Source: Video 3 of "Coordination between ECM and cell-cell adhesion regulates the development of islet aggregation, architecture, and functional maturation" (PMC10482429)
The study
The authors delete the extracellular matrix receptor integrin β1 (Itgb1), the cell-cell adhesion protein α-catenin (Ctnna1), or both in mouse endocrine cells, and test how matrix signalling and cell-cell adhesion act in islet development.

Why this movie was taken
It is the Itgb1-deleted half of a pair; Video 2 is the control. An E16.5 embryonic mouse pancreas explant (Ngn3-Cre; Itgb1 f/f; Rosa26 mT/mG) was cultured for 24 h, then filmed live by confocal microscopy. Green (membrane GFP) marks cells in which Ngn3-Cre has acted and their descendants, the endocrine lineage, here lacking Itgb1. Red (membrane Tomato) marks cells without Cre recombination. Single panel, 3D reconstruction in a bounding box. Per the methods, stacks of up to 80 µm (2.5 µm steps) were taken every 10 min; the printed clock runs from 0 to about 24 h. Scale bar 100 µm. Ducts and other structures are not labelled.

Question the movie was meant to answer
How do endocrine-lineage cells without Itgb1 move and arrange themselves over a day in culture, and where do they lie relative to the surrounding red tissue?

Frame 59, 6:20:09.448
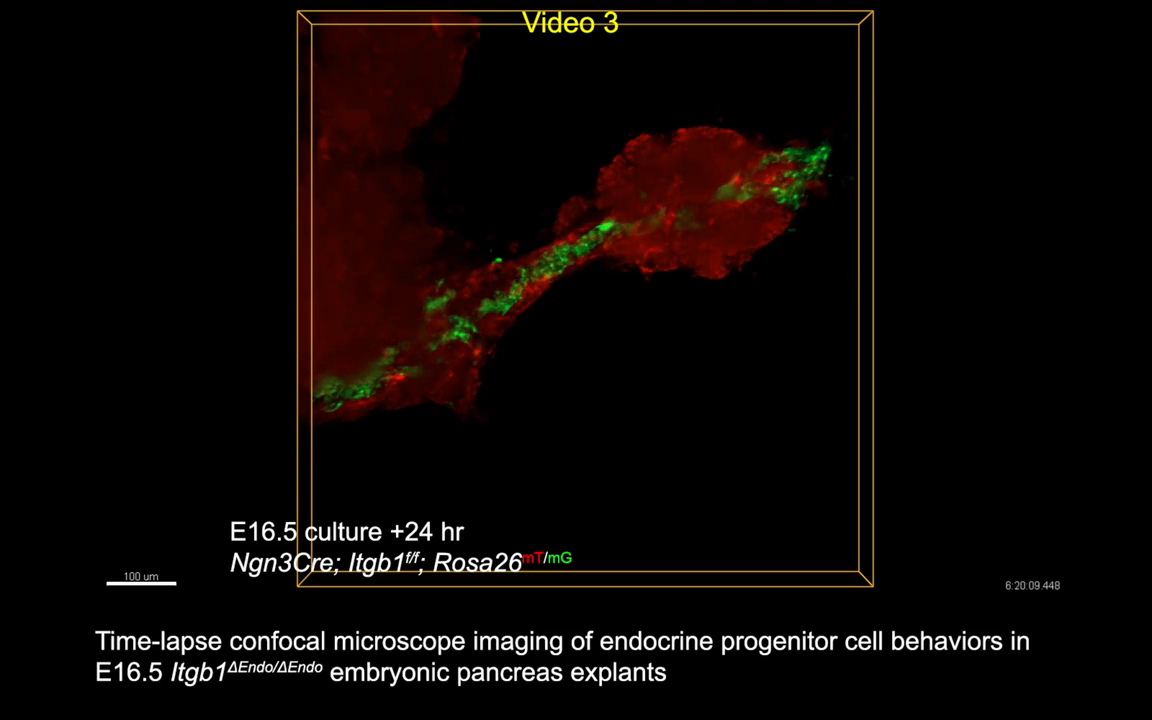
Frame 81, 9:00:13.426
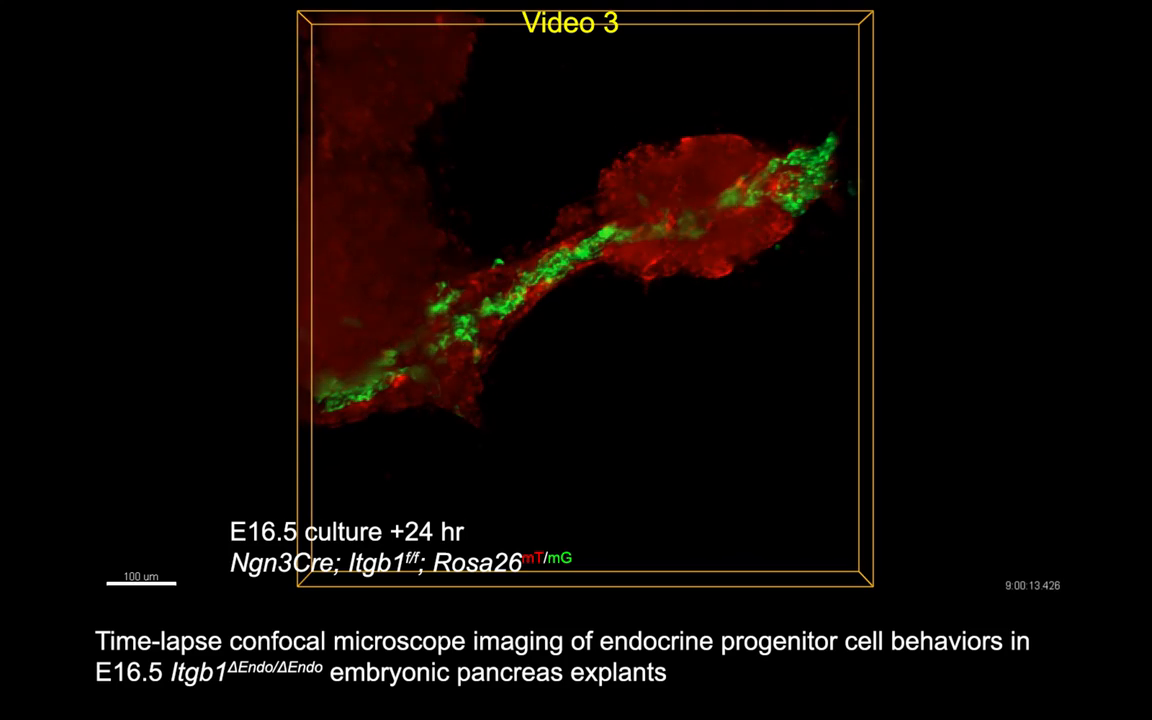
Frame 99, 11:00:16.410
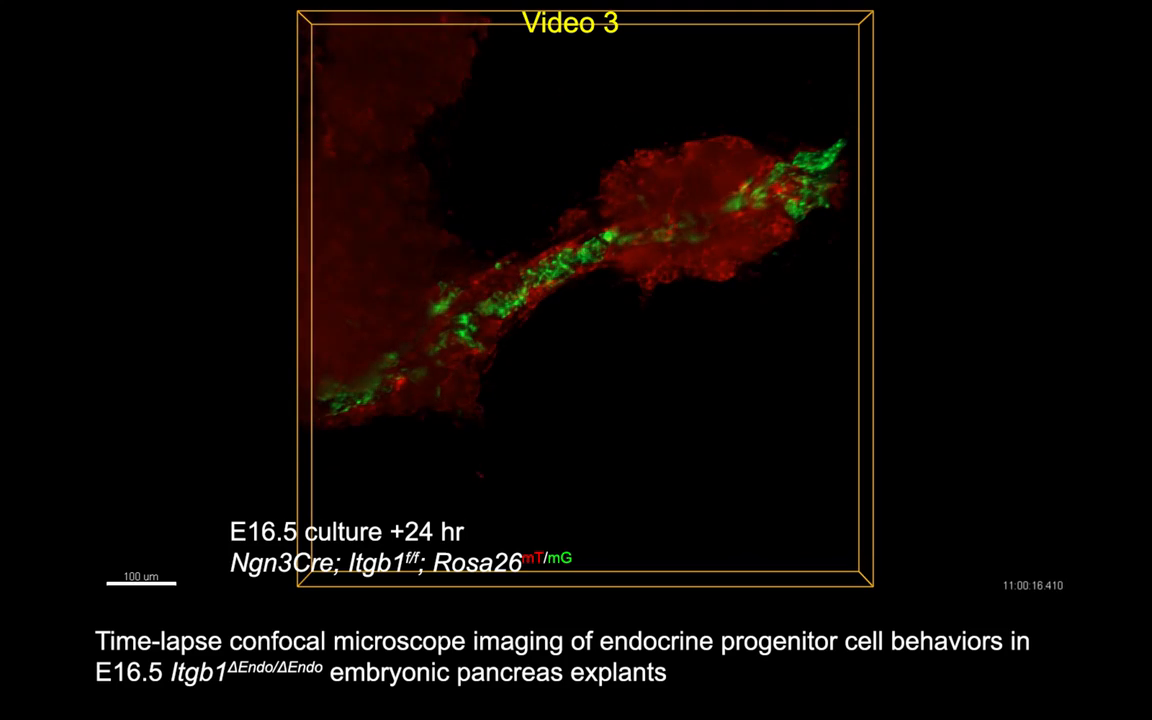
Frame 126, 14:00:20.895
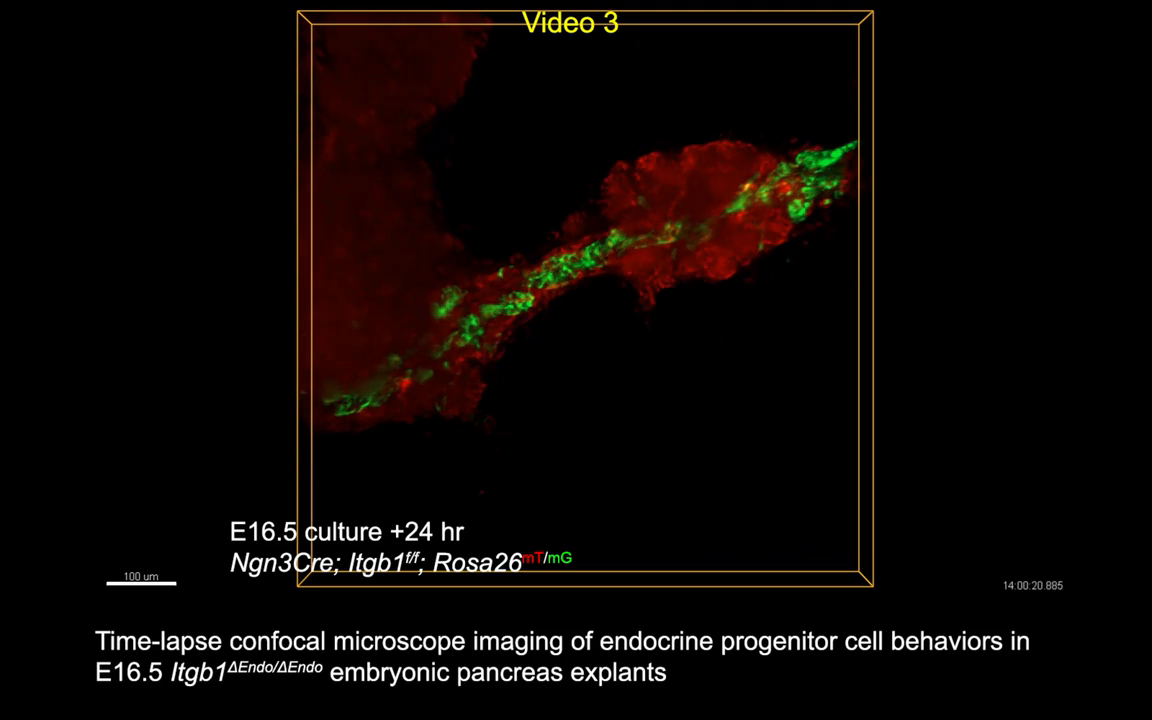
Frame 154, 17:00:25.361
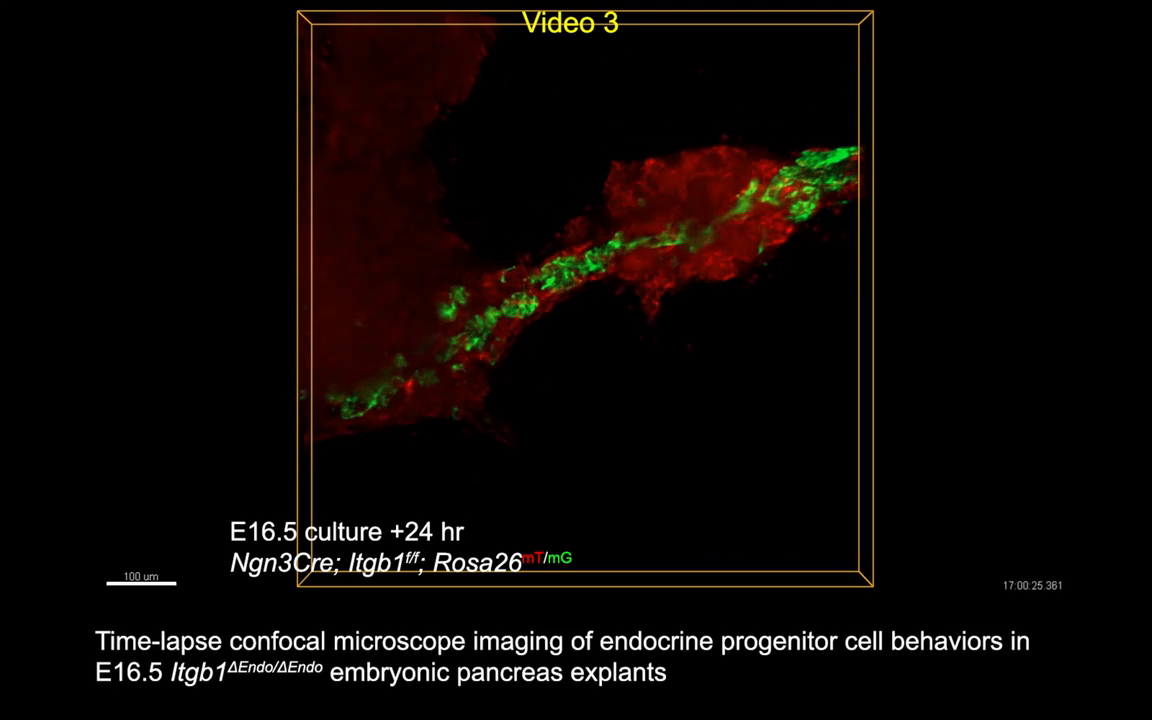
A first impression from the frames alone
A continuous Itgb1-deleted endocrine cord pinches at one site and parts into two separate clusters without the bridge lengthening. Seen: a shallow waist by about 6 h narrows to a GFP-positive thread by about 14 h. It becomes a gap with faint remnants by 17 h, and the shorter piece then rounds into a sharply bounded oval that does not rejoin the longer piece. The earlier notes put the bridge span at about 270 µm at the start and 255 µm at 14 h, which argues against simple stretch. Inference: cells that adhere to each other but hold matrix weakly could bead up under cortical tension. Known: fission of endocrine cords has been proposed for normal islet formation, so integrin loss need not be the cause. The control bridge lineage stays a thin, uneven string, but its starting cord was different. Live division of a cord is informative because it shows a cluster arising by separation rather than by gathering of single cells.

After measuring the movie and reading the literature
An integrin-less endocrine cord breaks into pieces
In one mouse pancreas explant whose hormone-cell lineage lacks an extracellular matrix receptor, one continuous string of these cells thins at one site and parts into separate clusters, after being briefly tied again by a hair-thin membrane thread.

What cannot be tested comes first: one explant, one cord and one lasting break, seen in a projection, with no matched control cord, no measure of tension and no tracked cells.

Developing islets are thought to begin as cords of endocrine cells that later separate into round clusters. This movie shows one cord, from a lineage deleted for integrin β1, parting.

At the start, green cells form a continuous band along a tissue bridge, with a shallow waist and a dimmer near end. I measured how strongly green signal joins the two sides of the waist, and repeated the measure inside the long piece. At first they match. The neck then weakens unevenly: at 10-11 h it is still no weaker than the rest of the cord, and only from 11-12 h does it fall clearly behind. At 16-17.7 h it stands at 0.06-0.08 against 0.41-0.63. Strength inside the cord also declines with time, so part of the early loss is general, but not the final gap. Both pieces stay bright and the gap appears at several thresholds.

The first reader's account needs two changes. A hair-thin green thread spans the gap at 18.3-19.7 h, then breaks, leaving a dot; the lasting break is at about 20-21 h. And the short piece does not simply round up: it is also pinched on its far side into an oval, about 60 by 33 µm, and a smaller bead, though that boundary fluctuates.

The bridge does not reliably lengthen (one outlying frame is a measuring failure), so plain stretching is unlikely. A cohesive cord withdrawing to either side of a neck fits best. I could not show compaction: the long piece does not measurably thicken. Red Cre-negative tissue fills the gap and may help cut it. The pieces might also have been two abutting units from the start.

Nothing shows that integrin loss causes the parting. The control bridge holds a thin string broken from the outset.

The authors' supplementary figure shows this site, joined at 0 and 8 h and apart at 16 and 24 h, with arrows on both pieces. They call them prematurely clustered islets and do not describe a division. The nearest known work, PMC2770846, proposes cord fission from fixed normal tissue, mostly after birth; clonal tracing finds fusion more prominent early. What remains new is a timed view of a single embryonic event with its last tether. It suggests that this one pair of 'premature clusters' came from splitting.

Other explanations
1. Red (Cre-negative) tissue wedges in and cuts the neck (about 20%; may act together with withdrawal). For: red fills the gap and a compact red body sits in the notch from about 17.7-18.3 h. Against: it is distinct only after most of the neck is lost; order of earlier red strands unresolved.
2. Two units abutting from the start, overlapping or loosely touching in projection, then drifting apart (about 20%). For: waist and dimmer proximal end at frame 1, apart at threshold 60; the paper's arrows mark both spots at 0 h. Against: neck strength at 0.3-2 h matches that inside the cord (0.70-0.87 against 0.71-0.91).
3. Passive stretch of the bridge (<5%): no reliable lengthening, though bending could shear the neck and tilt could hide length.
4. Focus, bleaching or display (about 5%): both pieces stay bright, but within-cord strength also falls with time, so some of the decline is general; the final neck (0.02-0.05 against 0.33-0.47) is well beyond that.
5. Death of neck cells (5-10%): the bright dot could be a fragment; no death marker.

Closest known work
PMC2770846 (opened), the nearest: proposes that embryonic and neonatal endocrine cords divide by fission into islets. Same: cord to separate rounded clusters. Differs: fixed normal pancreas P1-P21, inferred from size distributions and alpha-cell linings, fission mainly from P12-P14; not filmed. Left as new: the filmed course of one event, before birth stage, in an Itgb1-deleted lineage, with its late tether.
PMC7541446 (opened): clonal tracing; 'beads on a string' at E18.5, fusion more prominent early, a low rate of fission after birth. Fixed and normal. Its early-fusion result is a caution against reading every neck as fission.
PMC10482429 (source, opened): shows the two pieces in stills, reads them as premature clustering.
PMC7546031 (passages read): live zebrafish islet cells with protrusions that become intercellular bridges during coalescence; similar links, opposite direction.
PMC5818004 (opening of the abstract only): fine protrusions between zebrafish islet cells.

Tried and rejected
Optical-flow tracking across the neck: forward-backward error 30-115 px for green, far worse for red; no cell-level claim is made. Thickening of the long piece as a test of compaction: not found (17-25 px throughout), so compaction is no longer claimed. Circularity of the short piece: depends on threshold, not used. Automatic gap finding chose wrong pairs at frames 166, 189, 216; ignored. Bridge length at frame 204 (162 px) discounted as a segmentation failure after looking at the frame. Red intensity as proof of invasion: colour compression darkens red under green, so only its presence in the gap is used. The neck was chosen after seeing the outcome, so it is one event, not a rate.

